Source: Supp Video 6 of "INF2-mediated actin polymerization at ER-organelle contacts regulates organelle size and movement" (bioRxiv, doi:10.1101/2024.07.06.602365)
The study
The authors use live Airyscan confocal imaging of human U2OS cells to test whether INF2, a formin with an ER-anchored isoform (INF2-ER) and a cytosolic isoform (INF2-CYTO), affects the shape and movement of mitochondria, endosomes and lysosomes.

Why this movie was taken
It is the mitochondrial part of a comparison of organelle movement between conditions. Only the mitochondria channel (MitoTracker Deep Red, grey) is shown. Top row, left to right: Control (wild-type), INF2-ER KO (ER isoform knocked out), INF2-ER KO + INF2-ER (GFP-tagged isoform put back). Bottom left: INF2-ER KO + INF2-ER(K792A), a point mutant that polymerises actin poorly. Bottom middle has no label; from the order in the paper it is probably INF2-ER KO + INF2-CYTO. Bottom right is empty except for the clock. Each panel shows a different cell. The clock runs from 0 to 349.28 s over 75 frames, about 4.7 s apart. Scale bar 10 µm.

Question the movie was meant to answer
Do mitochondria move differently between these conditions, and if so, how?

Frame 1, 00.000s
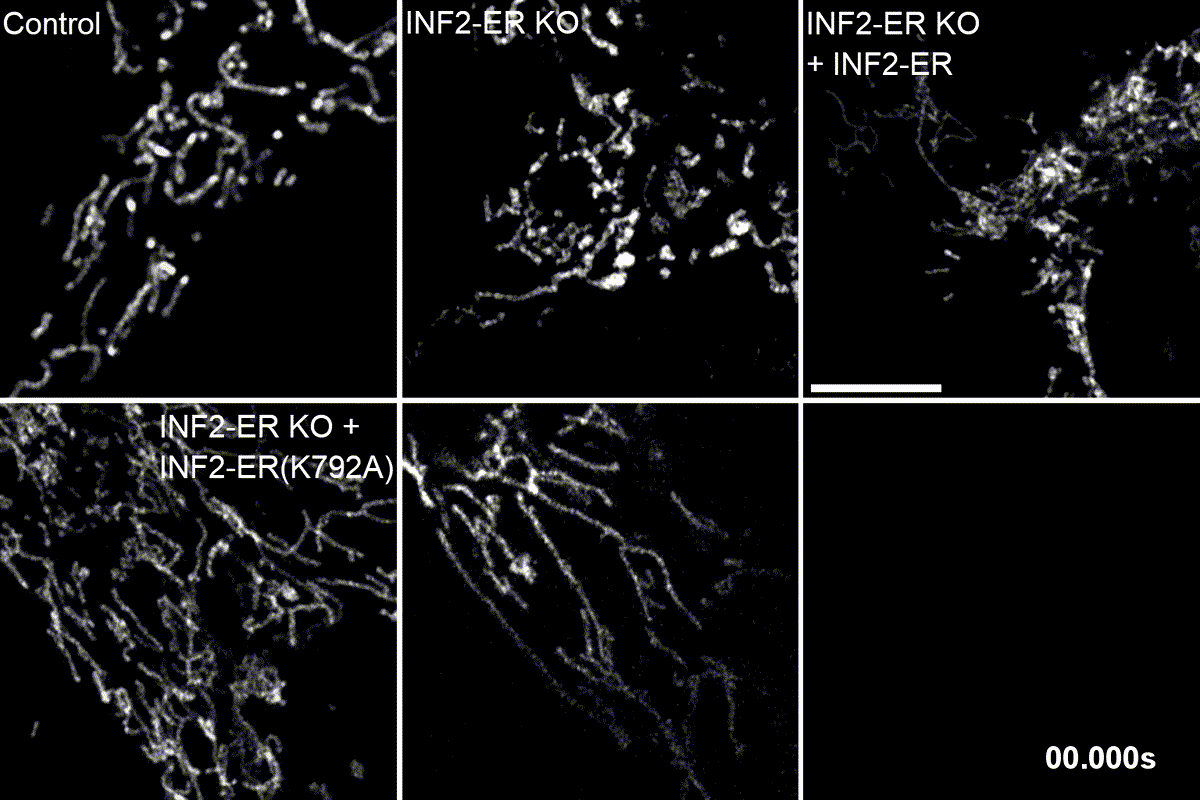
Mitochondria in these human U2OS cells form a population of tubules that fuse, divide and travel, mainly along microtubules pulled by kinesin and dynein, while actin can tether, push or constrict them. In other work, INF2 on the ER polymerises actin at ER-mitochondria contacts, which favours Drp1-driven division and calcium transfer into mitochondria. The experiment removes the ER isoform, then restores it, or supplies a mutant that polymerises actin poorly, to ask whether that actin also governs mitochondrial movement. MitoTracker Deep Red loads according to membrane potential, so the labelled mitochondria were energised when stained.

At the start, the control cell holds separate, short to medium tubules, some curved into loops. The INF2-ER KO cell mixes short pieces and thick, bright clumps with one long tubule reaching toward the periphery, so this cell does not look simply hyperfused, as reduced division might predict. With INF2-ER restored, mitochondria crowd into dense masses with thin outlying threads. The K792A cell has a dense network of slender tubules, and the unlabelled cell, probably INF2-CYTO, has long, roughly parallel ones, perhaps following microtubules. With one cell per condition, these shapes may reflect cell-to-cell variation, and a single frame says nothing yet about movement.

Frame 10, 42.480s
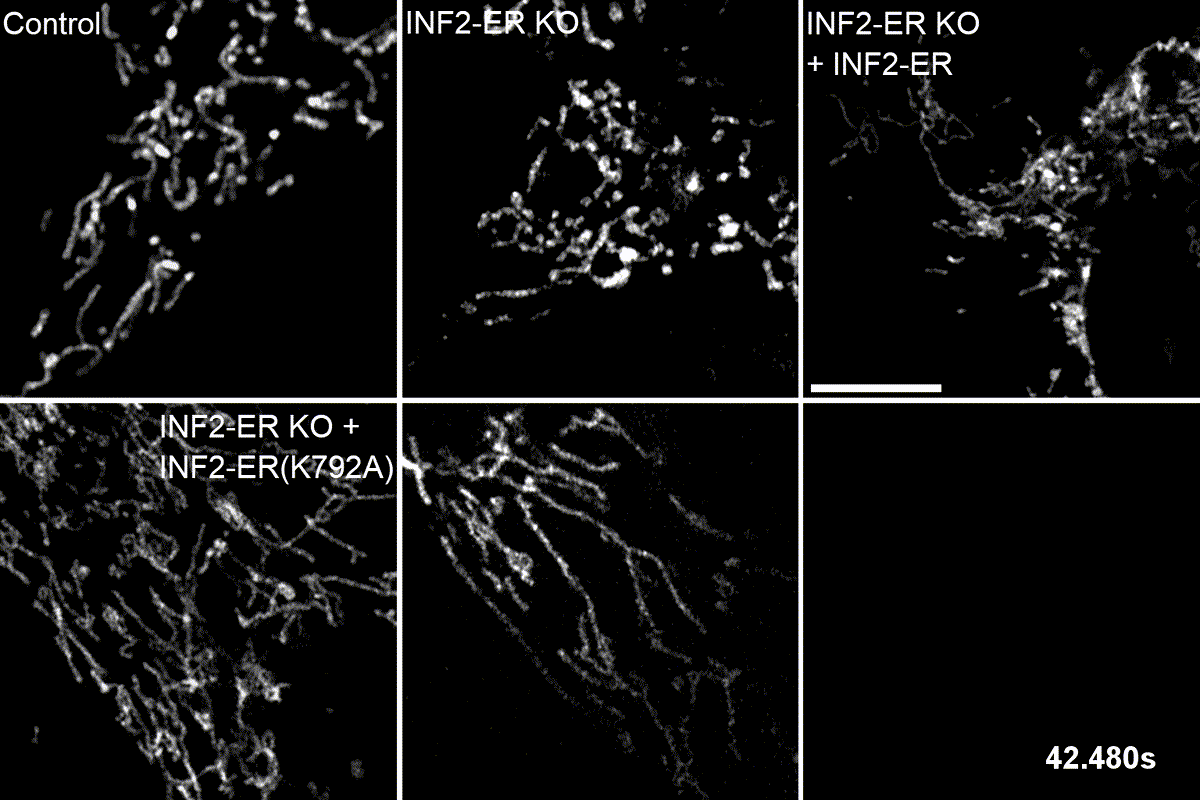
Mitochondria are mostly being reshaped and shifted locally rather than carried across the cell, and over these 42 s the INF2-ER KO cell rearranges most. Its short tubules shuffle and bend, and a thin strand briefly arches around an empty region, while the thickest clumps stay put. A compact mitochondrion at the edge of a diffuse cluster shifts over it and brightens as the cluster dims; the cluster is probably mitochondria just outside the focal plane. The long peripheral tubule keeps its course but thins near its base, which could be stretching, early constriction or a dip out of focus, so I would not call it division.

In the control, one loop opens into a hook while many neighbours hold position. K792A tubules slide and straighten within a largely preserved network, about as much as the control's. The dense masses of the INF2-ER rescue and the parallel tubules of the probable INF2-CYTO cell change least. Losing ER-bound actin may loosen mitochondria, letting microtubule motors jostle them, but tubule length and crowding differ between these single cells and could also explain this.

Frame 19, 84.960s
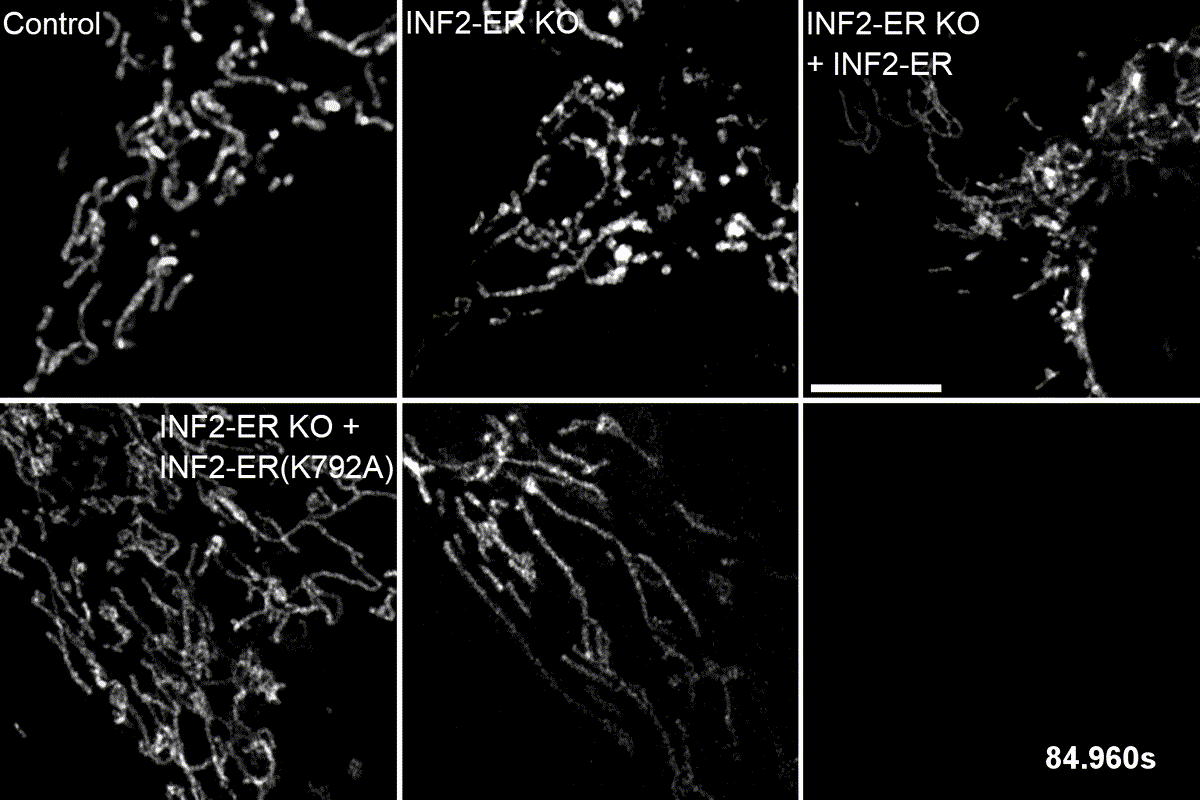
One small, isolated mitochondrion in the control cell now makes a directed run, gliding about 5.5 µm along the cell's margin between 57 and 76 s and then slowing. Its speed, roughly 0.3 µm/s, fits motor-driven transport along a microtubule, so cells with intact INF2 can still carry mitochondria over long distances. Most other control tubules only adjust at their ends.

Mitochondria in the INF2-ER KO cell still remodel most as a population, mainly by lining up and possibly joining. Short pieces gather along the border of the empty region and briefly form an almost continuous strand on its peripheral side at about 66–76 s. The long peripheral tubule meets the thick clumps again by 85 s, so its earlier thin base was not lasting division. Meanwhile a fine piece at its outer end curls into a small loop, as a slack or poorly anchored tip might.

K792A tubules bend and loop within a persisting network. Some outlying threads in the rescue shift or fade, but its masses hold, as do the long tracks of the probable INF2-CYTO cell. Greater mobility in the KO would fit weaker actin-based restraint, but alignment could equally reflect fusion, motor transport or simple overlap, which this channel cannot separate.

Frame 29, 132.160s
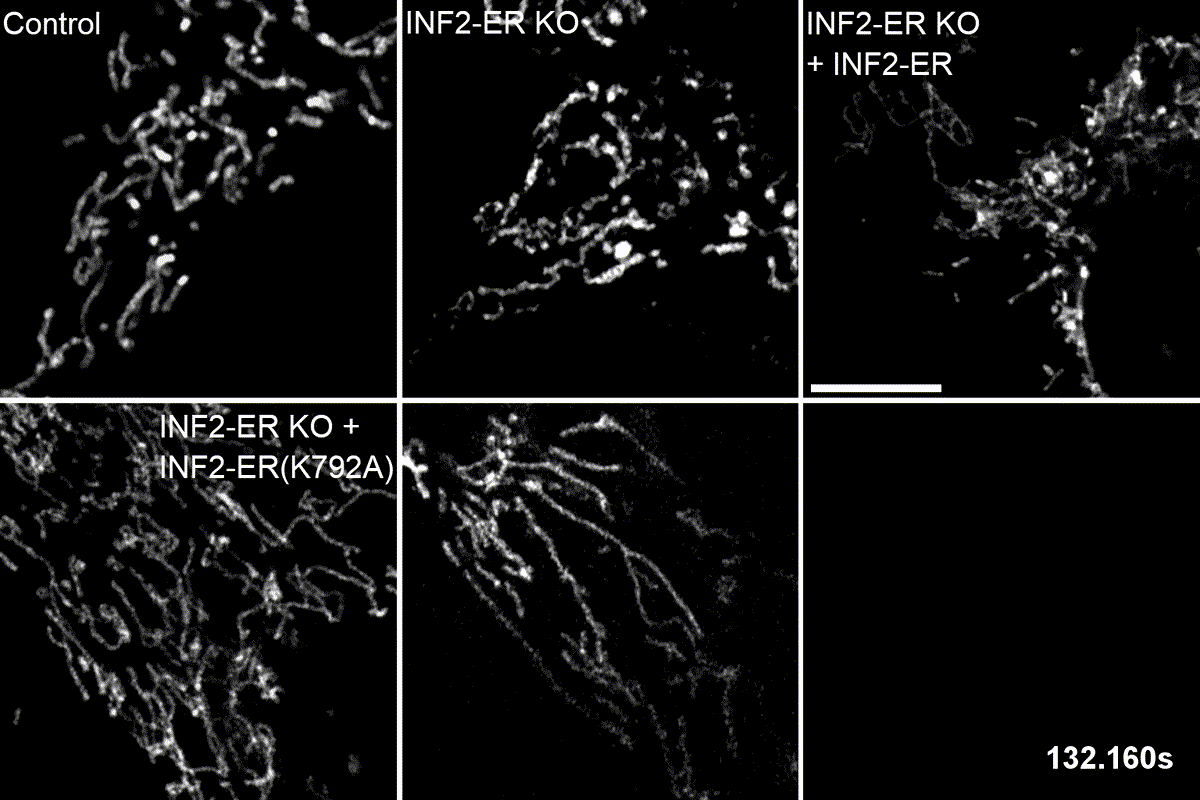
Mitochondria in the INF2-ER KO cell keep regrouping without forming lasting chains. Pieces on the peripheral side of the empty region draw into a nearly continuous row by about 118 s, while the strand on its inner side becomes interrupted lower down. That turnover makes motor-driven jostling or transient overlap at least as likely as fusion.

The long peripheral tubule stands apart from its base at most times between about 94 and 118 s, its end lying beside the stub from the clumps. By 127–132 s the two meet and form a wavier, connected-looking path, with the small loop beside its outer end. Two mitochondria touching end to side would explain this repeated making and losing of contact at least as well as one tubule that buckles.

In the control, an isolated short mitochondrion meets a spur from a branched peripheral tubule and the two look continuous by about 118 s, either fusion or close contact. A nearby tubule curls into a ring, but most neighbours hold position. K792A tubules bend and slide within their network. Probable INF2-CYTO tubules separate or straighten locally along persistent tracks, and the rescue's masses remain steadier. The KO cell moves most, consistent with weaker actin restraint but not proof of it.

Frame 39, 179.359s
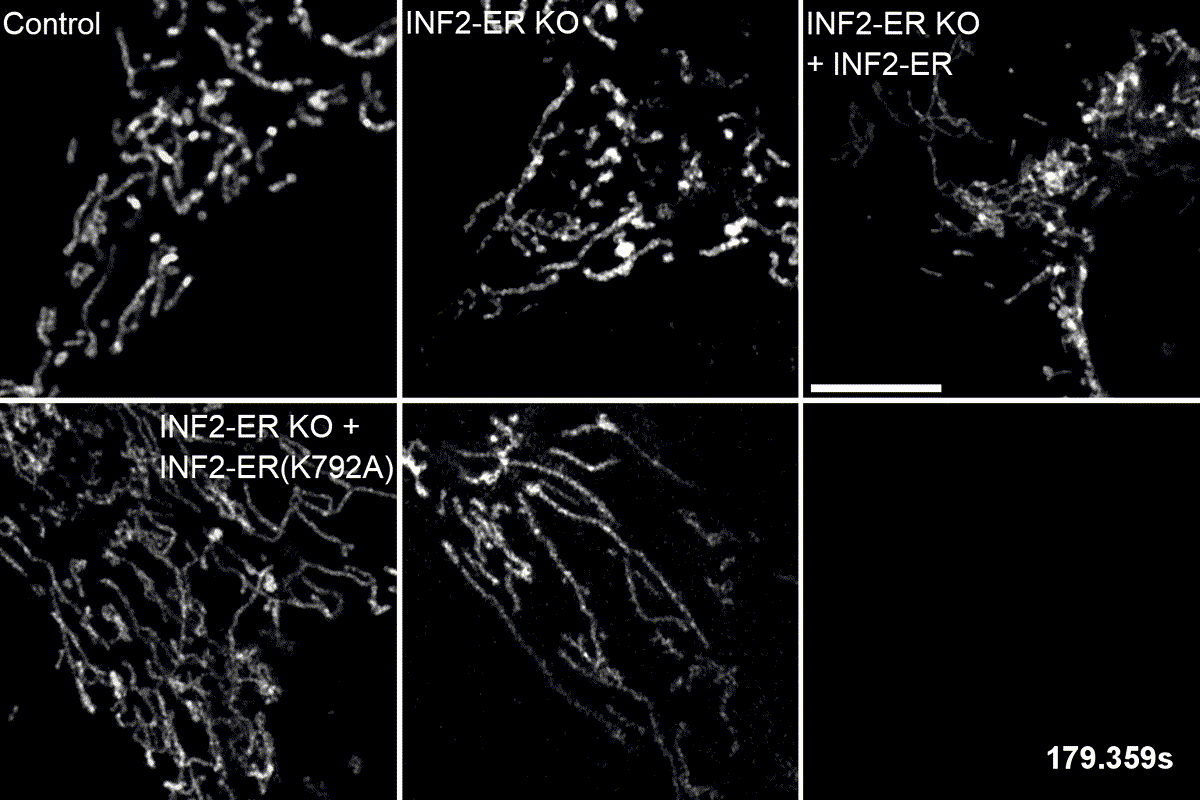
Mitochondria in the INF2-ER KO cell switch from wavy to straighter paths, and the long peripheral tubule comes away from the thick clumps. Its base opens at about 146–160 s, and afterwards its inner end lies beside the stub from the clumps, touching it on and off. It loses its waves by 179 s, so losing that attachment, rather than being pulled taut against a fixed clump, may be what lets it relax. The row on the peripheral side of the empty region becomes a straight, nearly continuous tubule by about 165 s and shifts inward, narrowing the gap, while the strand opposite breaks into compact pieces. Motors pulling along microtubules could do this.

The control's branched peripheral tubule breaks into at least three pieces at about 165–170 s and these stay apart through 179 s, which fits division or the release of overlapping mitochondria; its outward-reaching part folds into a curl. Mitochondria can therefore part in the control as well, although most of its tubules hold position.

K792A tubules bend and slide within their network. In the rescue, outlying threads rearrange more than the central masses; probable INF2-CYTO tracks persist. Weaker actin anchoring remains plausible for the KO cell, but actin is not imaged.

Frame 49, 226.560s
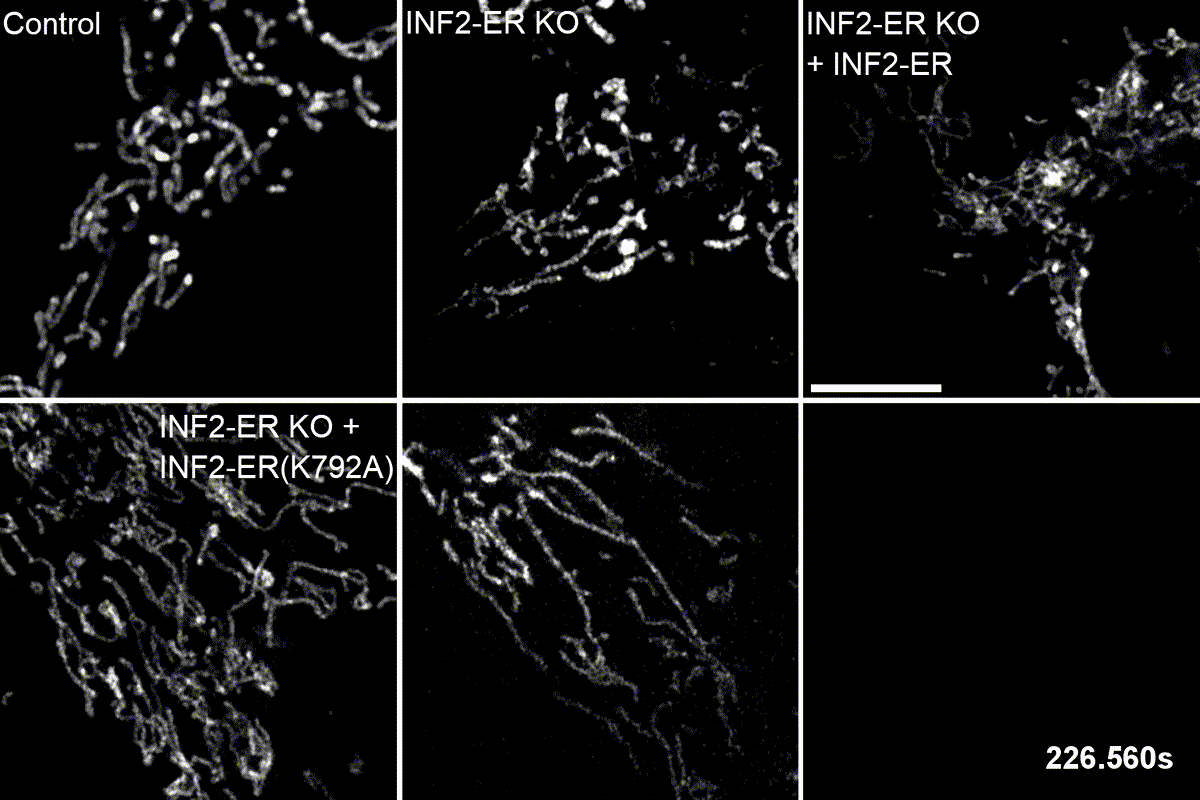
Mitochondria now part in two cells, most clearly in the probable INF2-CYTO cell. Its outermost long tubule kinks at about 198 s and breaks by 203 s, and the two ends draw apart to about 1.5 µm by 226 s. A second long tubule breaks at about 184–189 s and its outer part bends back into a hook. A kink followed by separating ends fits division with recoil, although Drp1 is not imaged. If this cell does lack INF2-ER, mitochondria can still divide without it.

In the INF2-ER KO cell, the straightened tubule on the peripheral side of the empty region comes apart at two places. Its upper stretches first lie side by side and then slide apart, and its lower end separates by about 203 s; by 226 s the parts are shorter and thicker. Separation of overlapping mitochondria is at least as likely as division here. Thin strands reach across the gap toward the cell interior and fine tips point outward, resembling the thin tubules that the kinesin KIF5B draws out along microtubules in other cells [PMC7478960]; this is probably motor pulling.

In the control, the ring opens into a straight tubule by about 212 s while most neighbours stay put. K792A tubules keep bending into loops, and the rescue's masses persist.

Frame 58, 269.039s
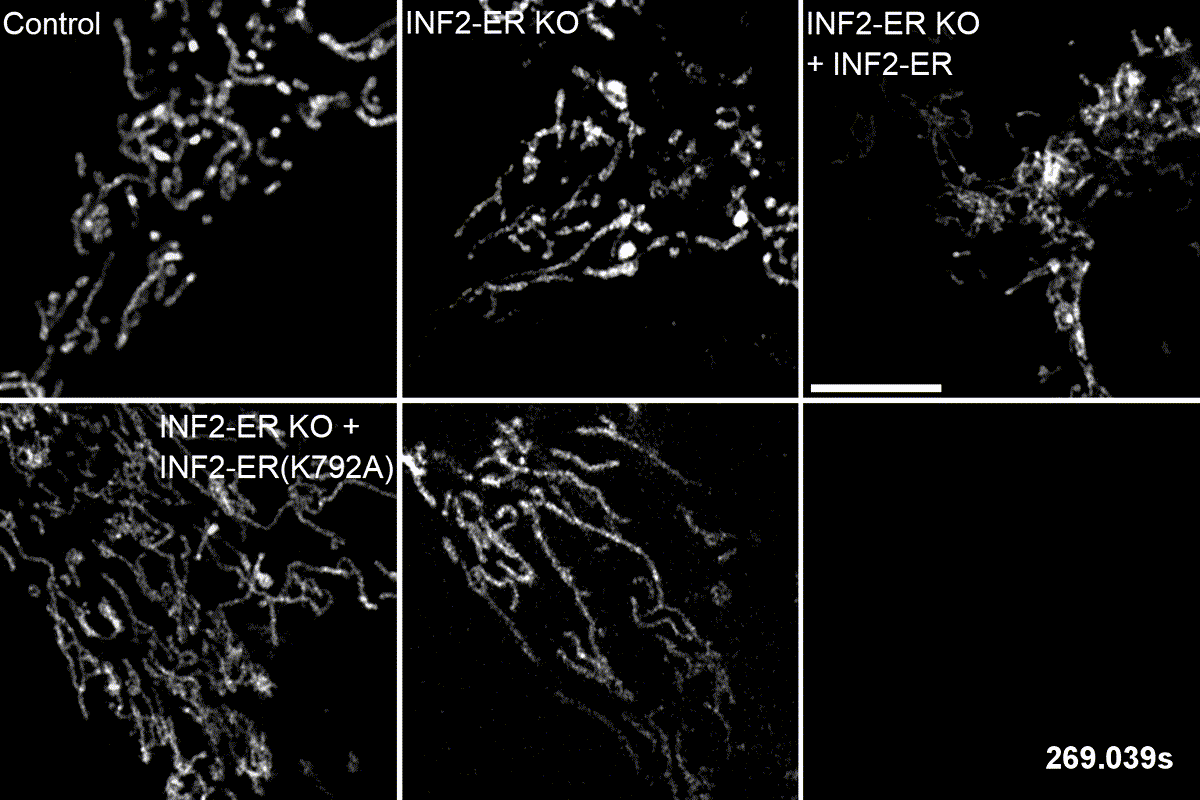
Mitochondria in the INF2-ER KO cell are drawn into straighter tubules that point toward the periphery, so the breakup seen earlier does not continue into general fragmentation. The tangle of thin strands at the peripheral side first forms a branched tubule by about 245 s, which then detaches and lies nearly parallel to others by 264–269 s. Beaded pieces on the inner side line up into a curved chain. A tubule linked to the thick clumps sends a fine end outward alongside the long peripheral tubule, so the two now run parallel and overlap for several micrometres. Motors pulling along shared microtubules would probably explain this alignment; fusion could contribute, but nothing here shows matrix mixing. The thick clumps again barely move.

In the probable INF2-CYTO cell, the outermost tubule stays divided and its gap reaches about 2 µm, which makes lasting division likely. Two neighbours that had converged separate again, and one long tubule bends. K792A tubules reshape locally, and one control cluster curls more compactly. The rescue's masses persist, but its outlying thread network draws in toward a tuft at the end of its stalk. The KO cell still reorganises most, but this is one cell per condition.

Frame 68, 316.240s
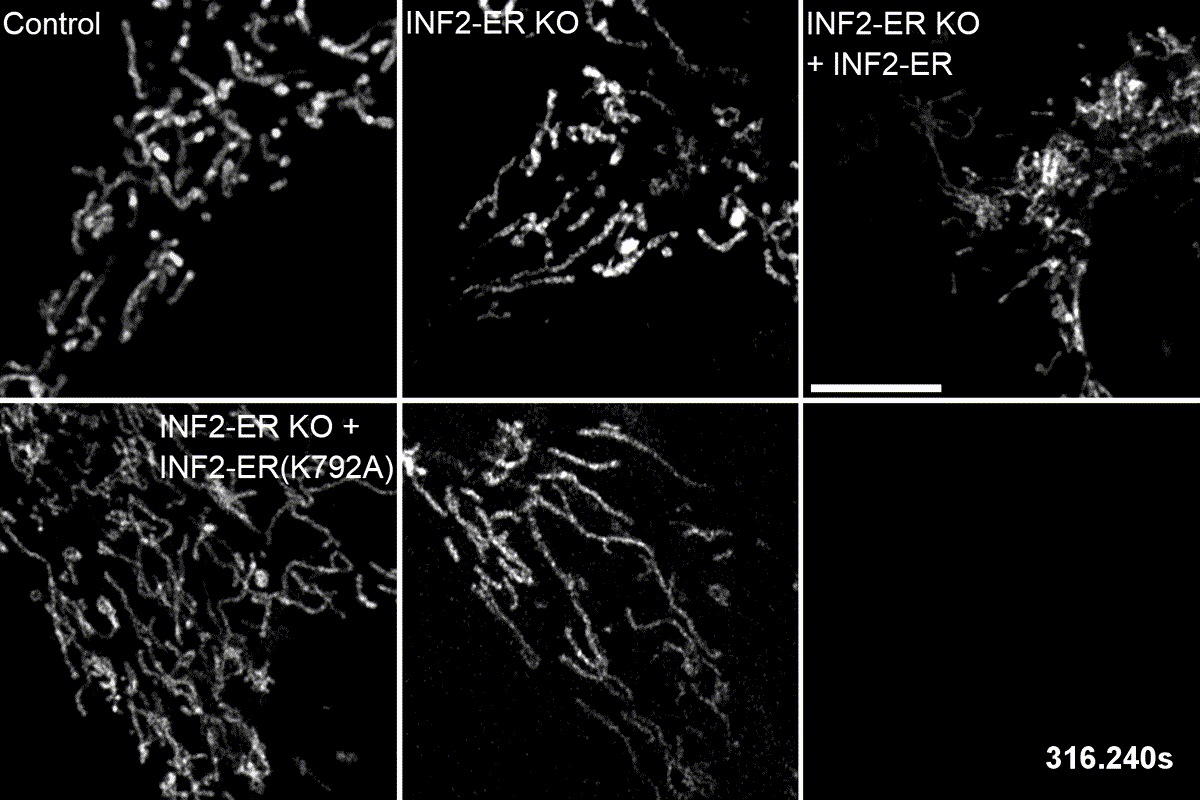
Mitochondria in the INF2-ER KO cell again lose some alignments and form others, so order appears to last only tens of seconds. The curved inner chain breaks into short pieces. The peripheral row nearly closes at about 274–278 s, then a gap reopens by 283 s, leaving a Y-shaped outer tubule that keeps its side branch. Around 302 s a thin thread spans the interior from the upper clump, probably drawn out by motors. The side strand at the outer end of the long peripheral tubule comes away by about 302 s, nearly touches again at 312 s and is apart at 316 s, so its separation is not yet secure.

K792A tubules draw away at about 274–278 s from a bright body that they had radiated from, and another tubule in that cell breaks at about 302–307 s, possibly by division. In the probable INF2-CYTO cell, the gap in the outermost tubule widens to more than 3 µm as both parts move away from each other, while a looped group resolves into shorter, parallel tubules. Control mitochondria mostly hold position. The rescue's masses also persist, while its most distant threads fade, probably by leaving focus. Reduced actin restraint in the KO remains plausible, not demonstrated.

